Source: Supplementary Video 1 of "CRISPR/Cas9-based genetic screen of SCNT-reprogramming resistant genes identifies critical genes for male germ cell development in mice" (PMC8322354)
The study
The authors inject Cas9 mRNA and two or three guide RNAs into C57BL/6N mouse zygotes to disrupt selected testis-expressed genes, then examine the adult founder males: testis size and histology, sperm motility and shape, and fertilization in vitro.

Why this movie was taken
It is the control recording for the sperm tests. A sperm clot is taken from the epididymis of a control male (not a knockout founder), suspended in a drop of HTF (human tubal fluid) medium so that sperm can swim up and capacitate, and viewed after about 1 h of incubation. Single panel; no fluorescent marker is described for this recording and no labels or clock are visible. The file has 163 frames, about 55 of them distinct. Frame interval, playback speed and scale are not given. The paper does not name the individual areas seen in the frames. The caption is only "Supplementary Video 1"; the content is identified from the text.

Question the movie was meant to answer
After 1 h in the drop, do control sperm move, how, and how are they distributed in the field?

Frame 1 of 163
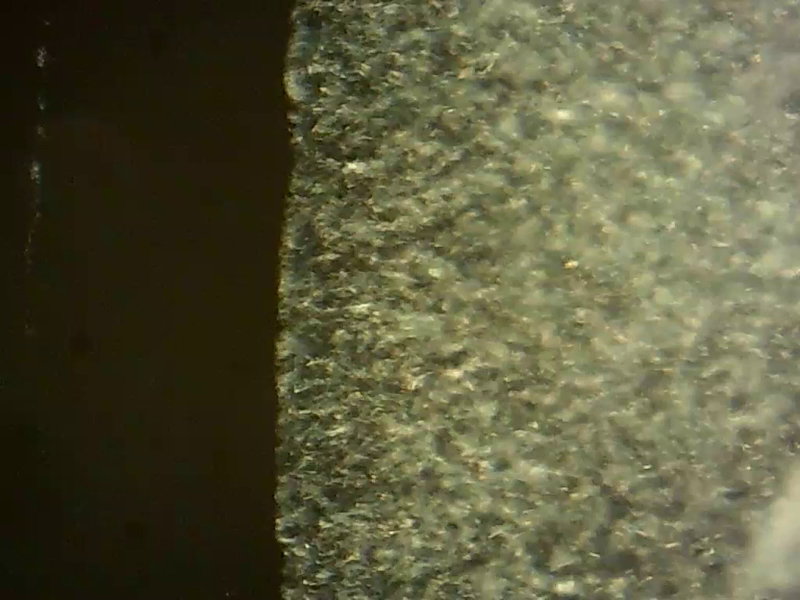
Mature mouse sperm, stored quiescent in the epididymis, have been released as a clot into a drop of HTF medium. Each carries a hook-shaped head, a midpiece packed with mitochondria and a long flagellum, whose dynein motors burn ATP to slide microtubule doublets and bend the tail. From other work, bicarbonate and calcium in such medium activate soluble adenylyl cyclase; cAMP and PKA then speed the beat, while albumin, where supplied, draws cholesterol from the membrane. Over about an hour this capacitates many sperm, and some become hyperactivated. The recording asks whether control sperm leave the clot and swim, the baseline against which knockout founders are judged.

After that hour, sperm have already populated the medium densely: light-scattering cells, unlabelled, fill it as a fine, overlapping texture right up to a sharp border, with almost none beyond. That border is probably the edge of the drop, which swimming cells cannot cross. The hazier, brighter interior probably holds more layers of sperm, and the pale mass at the far corner may be remaining clot. Spread this wide fits active dispersal, but suspension and convection could contribute. A single frame cannot show beating, and individual heads and tails are not resolved, so motility and capacitation remain untested here.

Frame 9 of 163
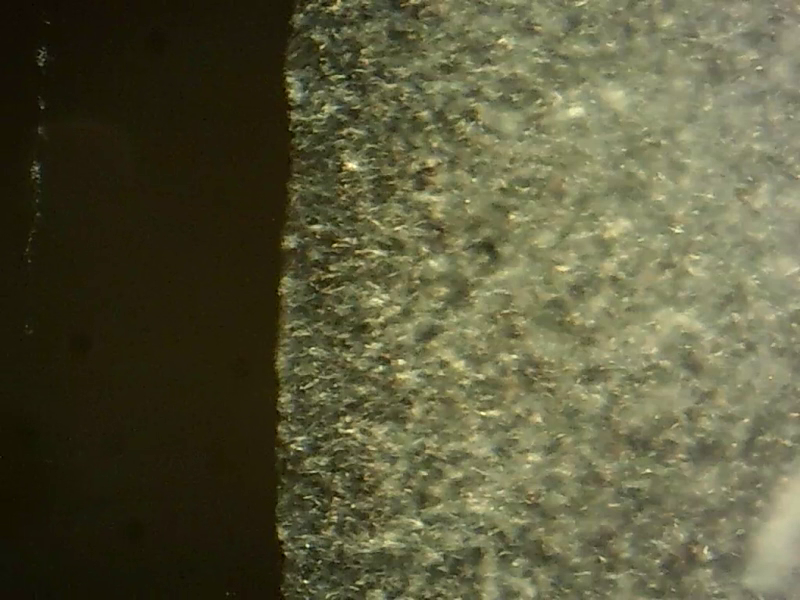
The control sperm are moving vigorously, and their flagella are probably driving it. Between successive views, the fine pattern of heads and tails in the crowded drop is almost completely rearranged, while the drop border, the specks outside it, the pale mass and a few bright points among the sperm stay put. Stage movement would shift these landmarks too, and a smooth current should carry recognizable patches in one direction, which I do not see. Brownian motion barely displaces cells this large over short times, although the frame interval is unknown. This strengthens the case for active motility left open earlier.

The overall distribution holds steady: sperm still fill the medium up to the border, with no visible net migration or swirl. Movements in many directions probably cancel out across the crowd. The fixed bright points could be immotile sperm or debris. Overlap prevents tracking single cells, so progressive swimming cannot be separated from beating in place, nor hyperactivation recognized.

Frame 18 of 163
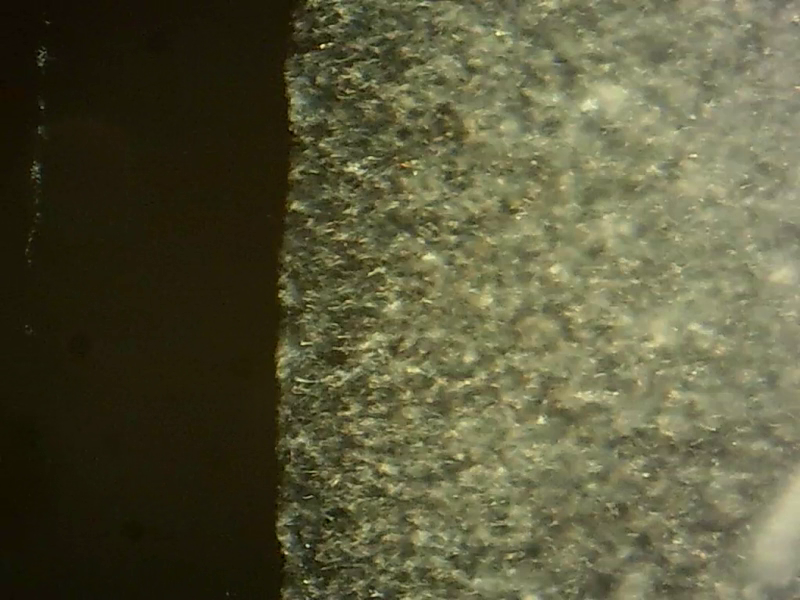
The control sperm keep moving without let-up: the fine pattern of cells is again replaced from view to view, while the drop border and the debris outside it hold still. Motility is therefore sustained, which requires a continuing ATP supply to the flagellar dynein; in other work on mouse sperm, much of it comes from glycolysis along the tail.

Near the border, where the drop probably thins and fewer sperm overlap, cells show as short streaks, many lying roughly across the border rather than along it. Sperm may be swimming toward or away from the edge, but side-lighting that favours cells at one angle, or motion blur, could give the same look. Deeper in, some hazy light and dark patches outlast the fine pattern, perhaps brief local crowding that disperses as cells exchange places. Sperm neither build up visibly at the border nor leave it, so the distribution looks steady over this short interval.

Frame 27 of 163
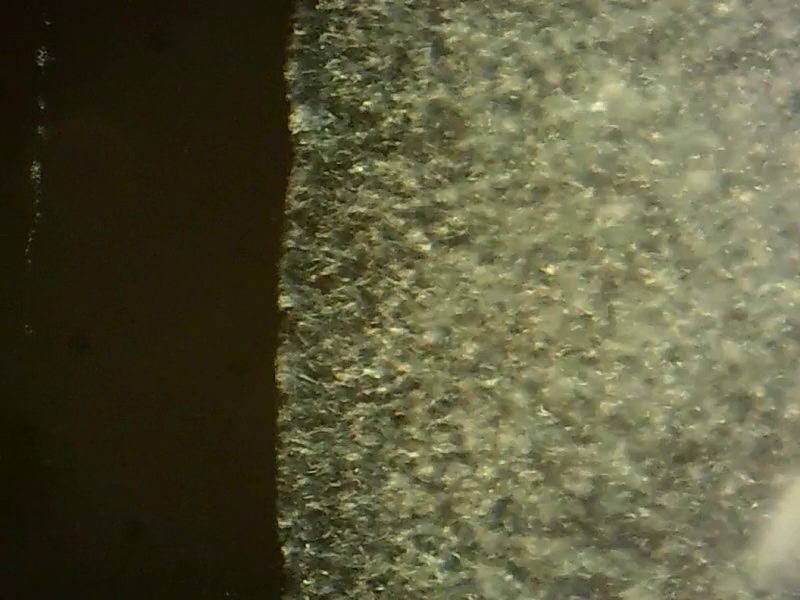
The control sperm keep up the same vigorous movement, and the population as a whole stays where it was. The fine pattern of cells is remade at every view, deep in the crowd as well as near the border, so motility is widespread rather than confined to one active patch. The border and the debris outside it hold their places, which still argues against drift.

More than four-fifths of the streaks still lie within 30° of the line across the border, and the same bias holds in the middle of the crowd, far from the edge. A bias that does not depend on the edge is more likely to come from side-lighting, which favours cells lying at one angle, than from sperm heading mainly toward or away from it. Sperm may still be turning and crossing in other directions unseen.

Where the crowd meets the border, one pale patch brightens, probably sperm gathering or a loose clump moving into view. In other work, dense ram semen can form collective swirls; I see none here. Swimming speed and hyperactivation remain unreadable, because no cell can be followed between views.

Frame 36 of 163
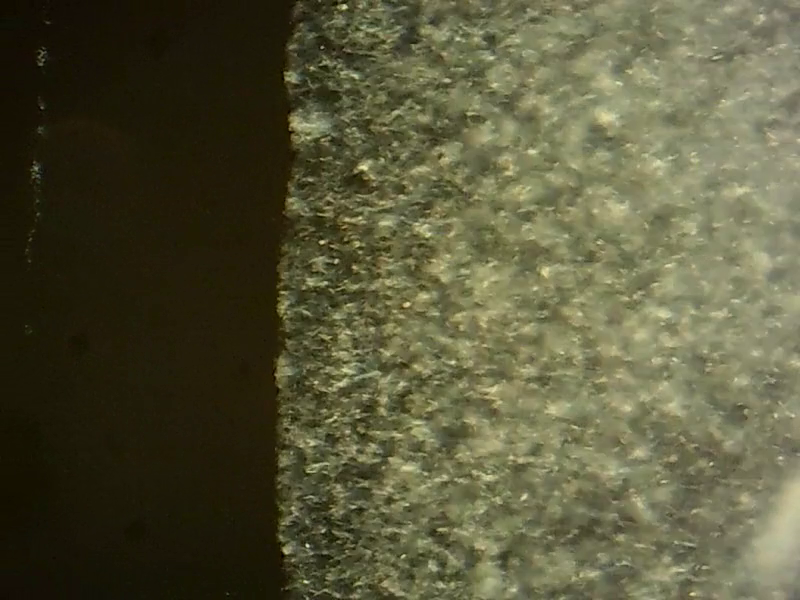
The control sperm go on moving at much the same intensity, and the crowd neither spreads nor retreats. The fine pattern is again remade throughout while the border holds, so the flagella are probably still being supplied with ATP.

The pale patch at the border keeps brightening and now reaches farther into the crowd. Sperm have probably gathered or stacked in more layers there, a local build-up within a population whose overall spread is unchanged; a loose clump moving into view could look similar.

A few bright points within the crowd turn over far more slowly than the cells around them. At least one, deep in the crowd, changes outline from a narrow hook to a small fan while staying near its place. It could be a sperm, or a few, held by the head with the tail still beating, as mouse sperm can be when tethered (PMC8159377). Another, deeper in, creeps by about half its width or more, which fits a small free cluster, or debris, nudged by passing cells. The surrounding turnover probably comes from sperm that are free to swim.

Streaks still lie mostly across the border. The sperm form no swirl or fast directed stream.

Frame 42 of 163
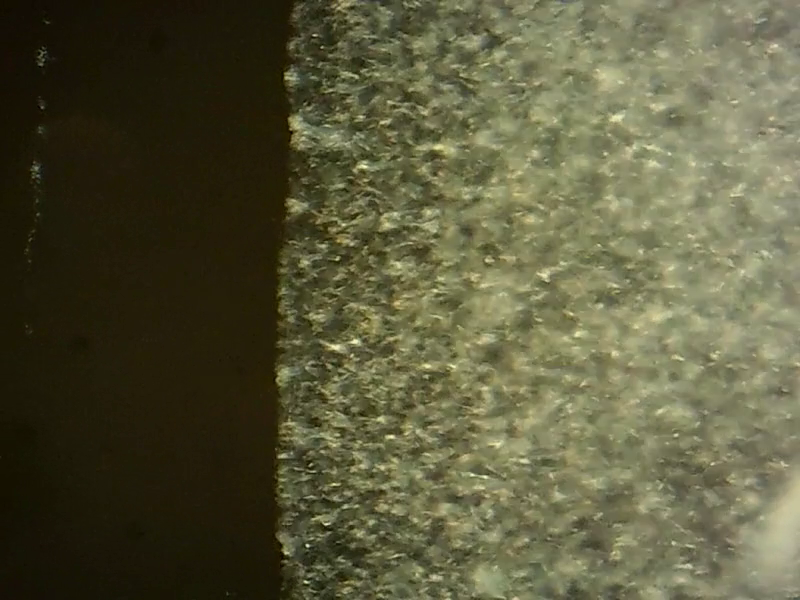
The control sperm keep swimming with no sign of tiring. The fine pattern of cells is remade at each view, while the border and the debris beyond it stay fixed, so individual sperm keep trading places within a population whose overall spread is steady.

One bright point within the crowd stays near its place yet keeps changing outline, from a compact spot to a flared shape and then a branched streak. A tethered cell or small cluster with one or more tails still bending would do this, but so would debris struck by neighbours. A second bright point, deeper in, keeps creeping a little farther inward, so not every such point is held in place.

The pale patch at the border is not pinned either: it dims and slides slightly along the edge, its inner part more than its rim, as a loose clump or a passing crowd of sperm would. A few small bright spots on the edge itself do hold exactly, and these are probably immotile sperm or debris stuck where the drop meets the dish. The build-up seen at the patch is therefore starting to disperse rather than growing.

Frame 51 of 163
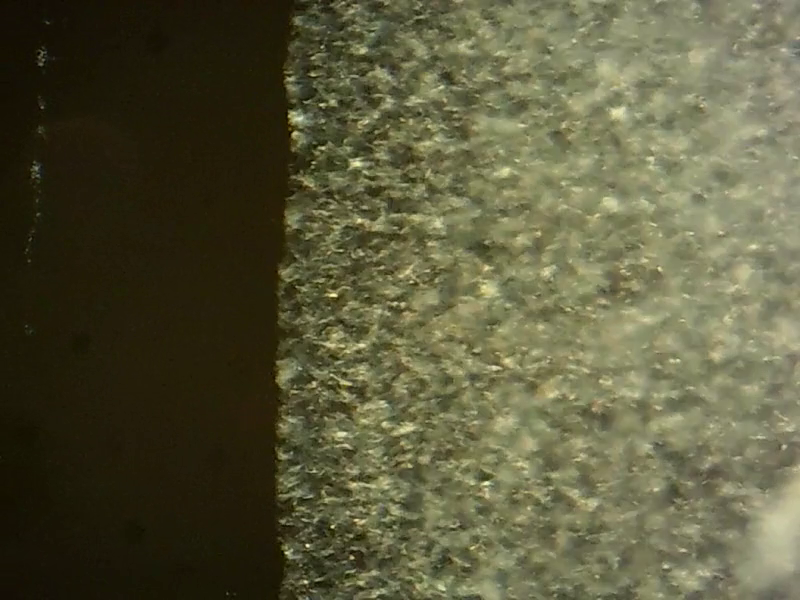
The control sperm are still swimming hard and mixing locally without a net move of the population. A dark gap beside a hazy pale cluster, both deep in the crowd, fades over the next two or three distinct views while the cluster softens more slowly, and the border and the outside debris hold still. This supports my earlier guess that such patches are local crowding that disperses as sperm exchange places, though it takes several exchanges of single cells to do it. Out-of-focus layers passing over one another could look the same.

The bright point deep in the crowd keeps near its place, going from a branched streak to a star shape and then a more compact spot. It may be tethered sperm, a small cluster, or debris being struck by passing cells. The pale patch at the border shrinks inward and slides back along the edge, so it probably consisted of mobile sperm or a loose clump rather than pinned material.

Streaks near the border still lie mostly across it. The sperm show no swirl or loss of activity.

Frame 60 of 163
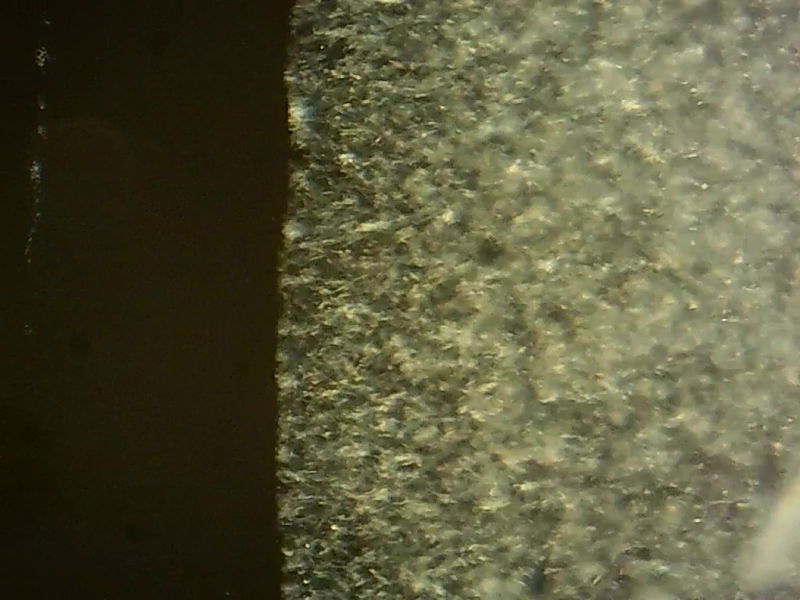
The control sperm are still active throughout the crowd and still make no net move: the fine pattern is remade at each view, while the border and the debris outside it hold. Two dark spaces stand out. One, in the crowd, deepens over several views; the other is a notch in the edge of the crowd beside the pale patch. Sperm are probably thinning out locally there over a time in which single cells change places several times, although a shadow could contribute to the first.

Near the border, several long, slanting streaks now lie side by side. These may be sperm briefly sharing a heading, since crowded elongated cells tend to line up, but motion blur or side-lighting could exaggerate this, and the rest of the crowd shows no stream or swirl.

The pale patch at the border keeps its brightness and slides a little farther back along the edge, over small edge spots that do not move. Deeper in, one bright point draws out into a streak and shifts by most of its own width. A sperm held by the head would pivot about a fixed spot, so this one is more likely a small cluster that swims weakly or is pushed by neighbours; struck debris remains possible.

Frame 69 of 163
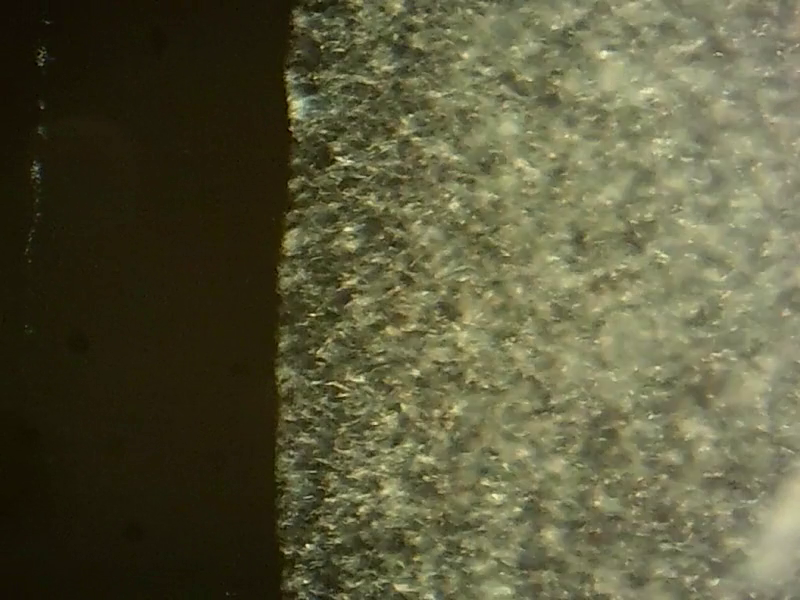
The control sperm keep swimming and rearranging locally while the population stays in place, so the hour in HTF has left them with sustained activity and no sign of exhaustion. The dark gap in the crowd fades over the next two views, and the side-by-side slanting streaks give way to short ones, most of them still lying across the border. The shared slant was therefore probably a brief encounter between neighbours, not the start of a stream, though cells passing through different focal depths could also make such patterns come and go.

In other work, swimming sperm gather along walls and follow them (PMC4876399). Here most of the strip just inside the border stays relatively dark, so I see no continuous rim; the thin liquid there may simply hold fewer layers of cells. The exception is the pale patch, which brightens as it slides a little farther along the edge, so sperm or a loose clump are collecting at that one place. Deep in the crowd, the bright point that had begun to shift travels on by about its own width, so it is carried or swims slowly rather than being held.

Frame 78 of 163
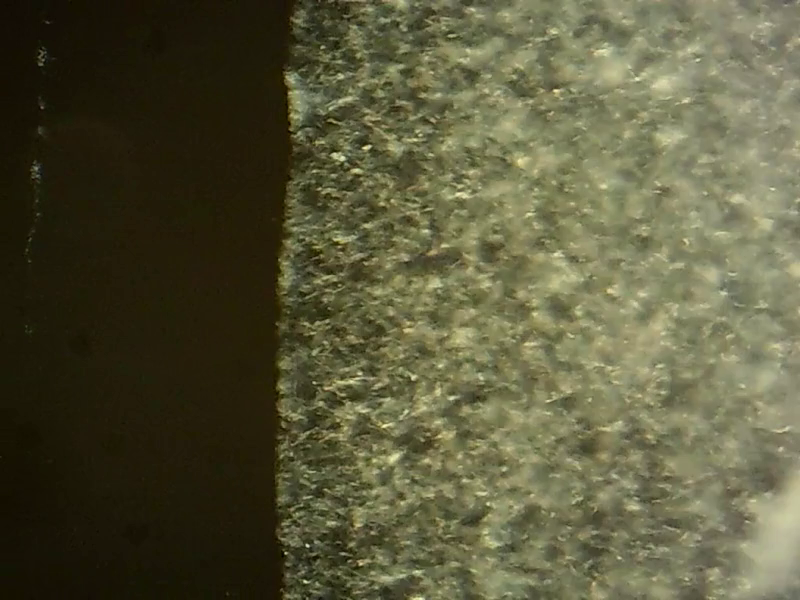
The control sperm keep swimming and exchanging neighbours without a visible drop in activity, and the population still makes no net move. Their fine pattern is remade at each view, while the border and the debris beyond it hold.

Not all of the crowd's structure turns over equally fast. Deep in the crowd, a hazy dark patch lasts through several views while the fine pattern around it changes, and nearer the border a small gap persists for two views and lengthens. Single sperm probably move in and out quickly, while local density, set by many cells, evens out more slowly. A shadow or a feature in another focal layer could also explain the patch.

The pale patch at the border peaks and then dims as it slides farther along the edge toward a small group of edge spots that have not moved. Those spots are probably stuck cells or debris; the patch itself is more likely a mobile crowd or a loose clump. The sperm still form no fast stream or swirl.

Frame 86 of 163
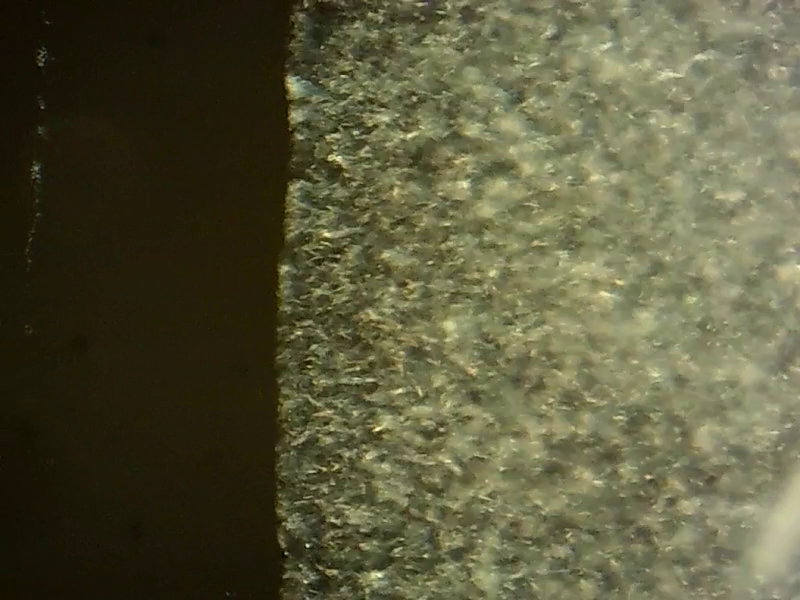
The control sperm keep swimming and mixing locally at about the same intensity, so nothing yet suggests failing flagella. The fine pattern is again remade throughout the crowd, while the border and the debris outside it hold. The lengthened gap nearer the border persists into the next view and then fades, and other gaps appear elsewhere, as expected if cells keep redistributing.

Not every cell joins in. In the thin strip just inside the border, about thirty small bright specks and short streaks have held exactly the same places through the recording so far. They are probably immotile sperm or debris stuck to the dish, and more may lie hidden farther in, under the thicker crowd. These too mostly lie across the border, which favours side-lighting over swimming direction as the cause of that bias.

A brighter point nearer the edge also stays nearly put here while its outline changes, but it has moved by about its own width since earlier in the recording. That fits a small cluster of sperm jostled by its neighbours, or debris, better than a firmly tethered cell. The population makes no net move and forms no swirl.

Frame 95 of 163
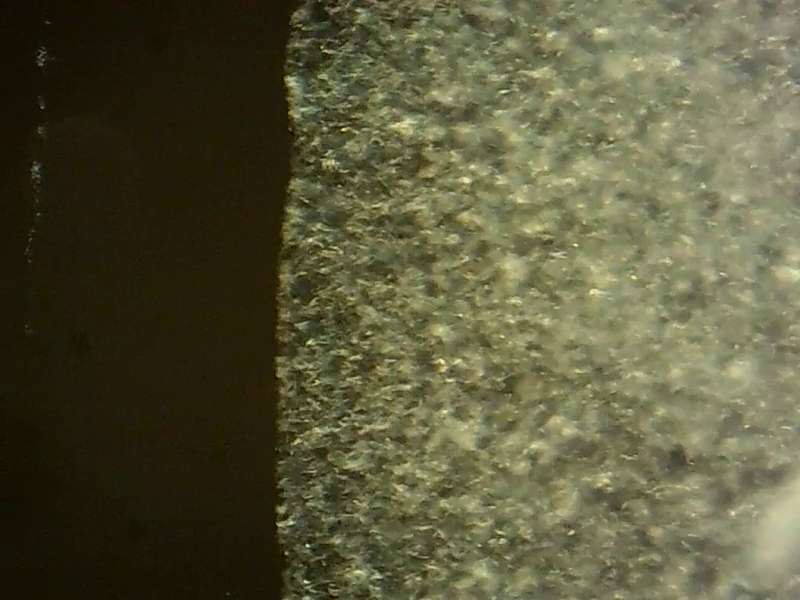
The control sperm keep swimming and trading places at about the same intensity. Their fine pattern is remade at each view while the border and outside debris hold still. The nearly parallel streaks just inside the border, which I thought might be slow or stationary sperm, are no longer recognizable, so that group was more likely a brief alignment.

Deep in the crowd, one hazy pale spot stays in nearly the same place throughout, softening as the fine texture around it changes, and a broader pale patch appears nearby in the last view. Both could be local crowding, which would disperse more slowly than single cells move, but the lasting spot could also be a clump in another focal layer.

The bright point nearer the edge goes from a flared streak to a compact comb of short parallel streaks and starts to slide along the border. A few sperm adhering side by side, slowly swimming or pushed by neighbours, would look like this; head-to-head agglutination is known in many mammals (PMC7463926), though debris cannot be excluded. The pale patch at the border shrinks back to its edge spots. The population makes no net move and forms no swirl.

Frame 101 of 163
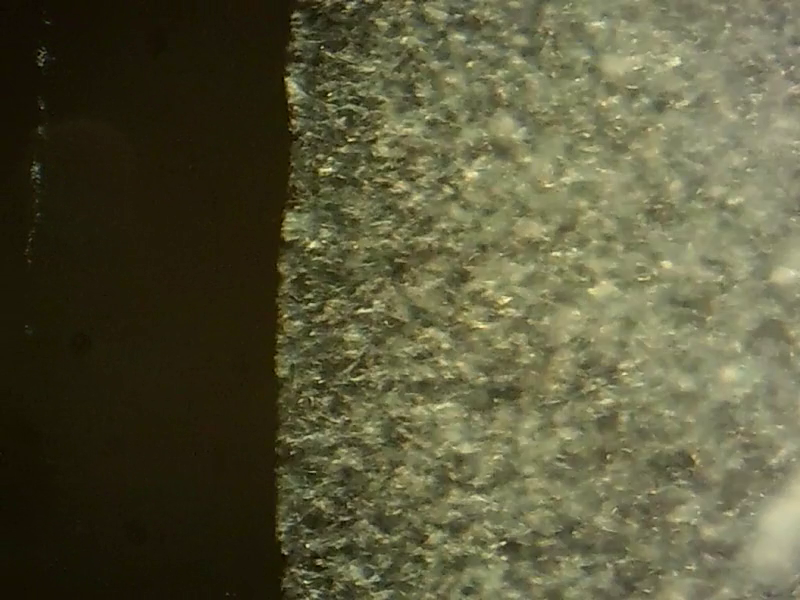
The control sperm keep swimming and changing places at about the same intensity, with no net shift of the population. The fine pattern of cells is again remade at each view while the border and outside debris hold.

Deep in the crowd, two hazy pale spots and a dark patch keep nearly the same places throughout, although their outlines soften and shift. Local crowding should have loosened as cells mixed, so I now lean toward slow or immotile clumps, or features in another focal layer, for the pale spots. A pale patch nearer the border becomes less distinct, as temporary crowding would.

A long, thin, slanting streak appears a short way inside the border in the last view only. It may be a flagellum or several sperm briefly in line, but its beat cannot be read from one view. A new pale patch also brightens at the border, away from the earlier one, probably from sperm passing there; one view cannot show lasting accumulation.

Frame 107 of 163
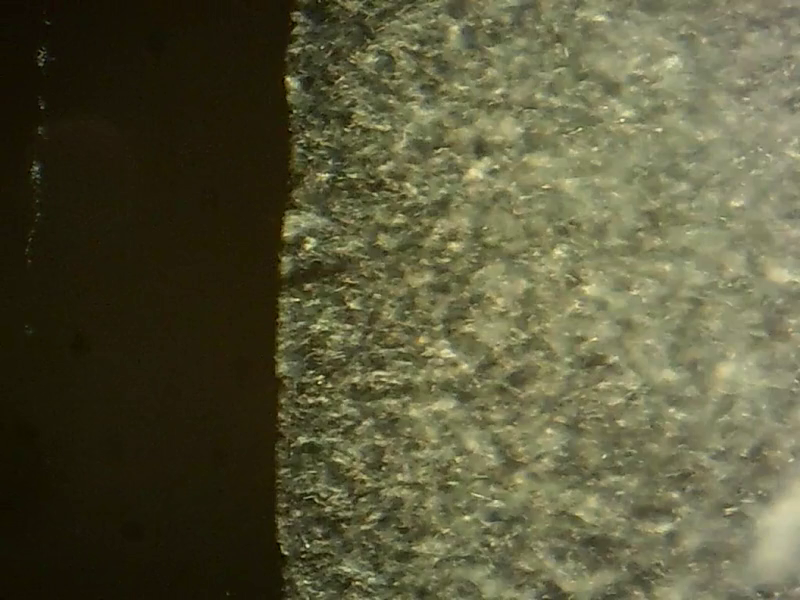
The control sperm keep swimming and mixing at about the same intensity, and the population makes no net move. The clearest local change is a narrow, dark lane running inward from the border beside the newer pale patch, darkening over the last few views and sharpest in the latest. Sperm have probably moved apart there briefly, which would show most where the liquid is thin, but a shadow or cells turning out of the light could look the same. The lane runs roughly across the border, as many neighbouring streaks do.

The newer pale patch itself has brightened and widened inward, so sperm or a loose clump have gathered at that part of the border, while the older patch has faded to its edge spots. Between the two, the bright comb-like cluster slides along the border by about half its width.

Deep in the crowd, the dark patch fades while the two pale spots stay close to their places. This supports separate explanations: a temporary low-density area for the dark patch, and slow or immotile clumps, or another focal layer, for the pale spots. The long, slanting streak is gone by the next view.

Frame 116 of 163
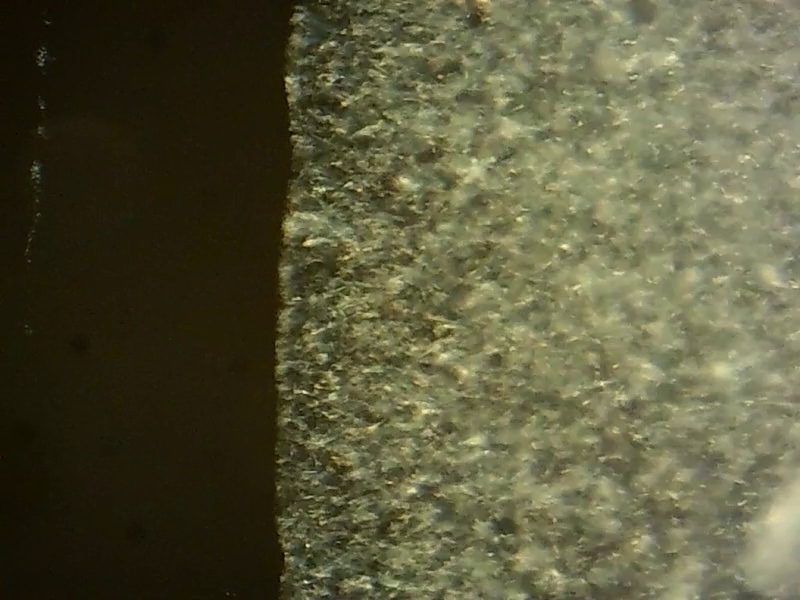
The control sperm keep swimming and trading places at about the same intensity, and the population makes no net move. The dark lane beside the newer pale patch fades gradually over the following views and becomes part of a broader, uneven dark area just inside the border. Neighbouring sperm have probably moved into and around it, so the lane looks like a brief separation of cells rather than a lasting channel. The pale patch keeps its brightness through these views, a local build-up that outlasts many exchanges of single cells.

The bright comb-like cluster goes on sliding along the border toward that patch, by nearly its own width. Its neighbours are replaced at every view while it keeps its identity, as a few adhering sperm or a piece of debris would.

Farther into the crowd, one thin, slanting streak keeps nearly the same place and angle for two views, then is gone. It may be a sperm that was slow or briefly held and then swam off, but a cell turning out of the light would also vanish.

The two pale spots deep in the crowd persist, one of them dimmer. The sperm show no fast stream or swirl.

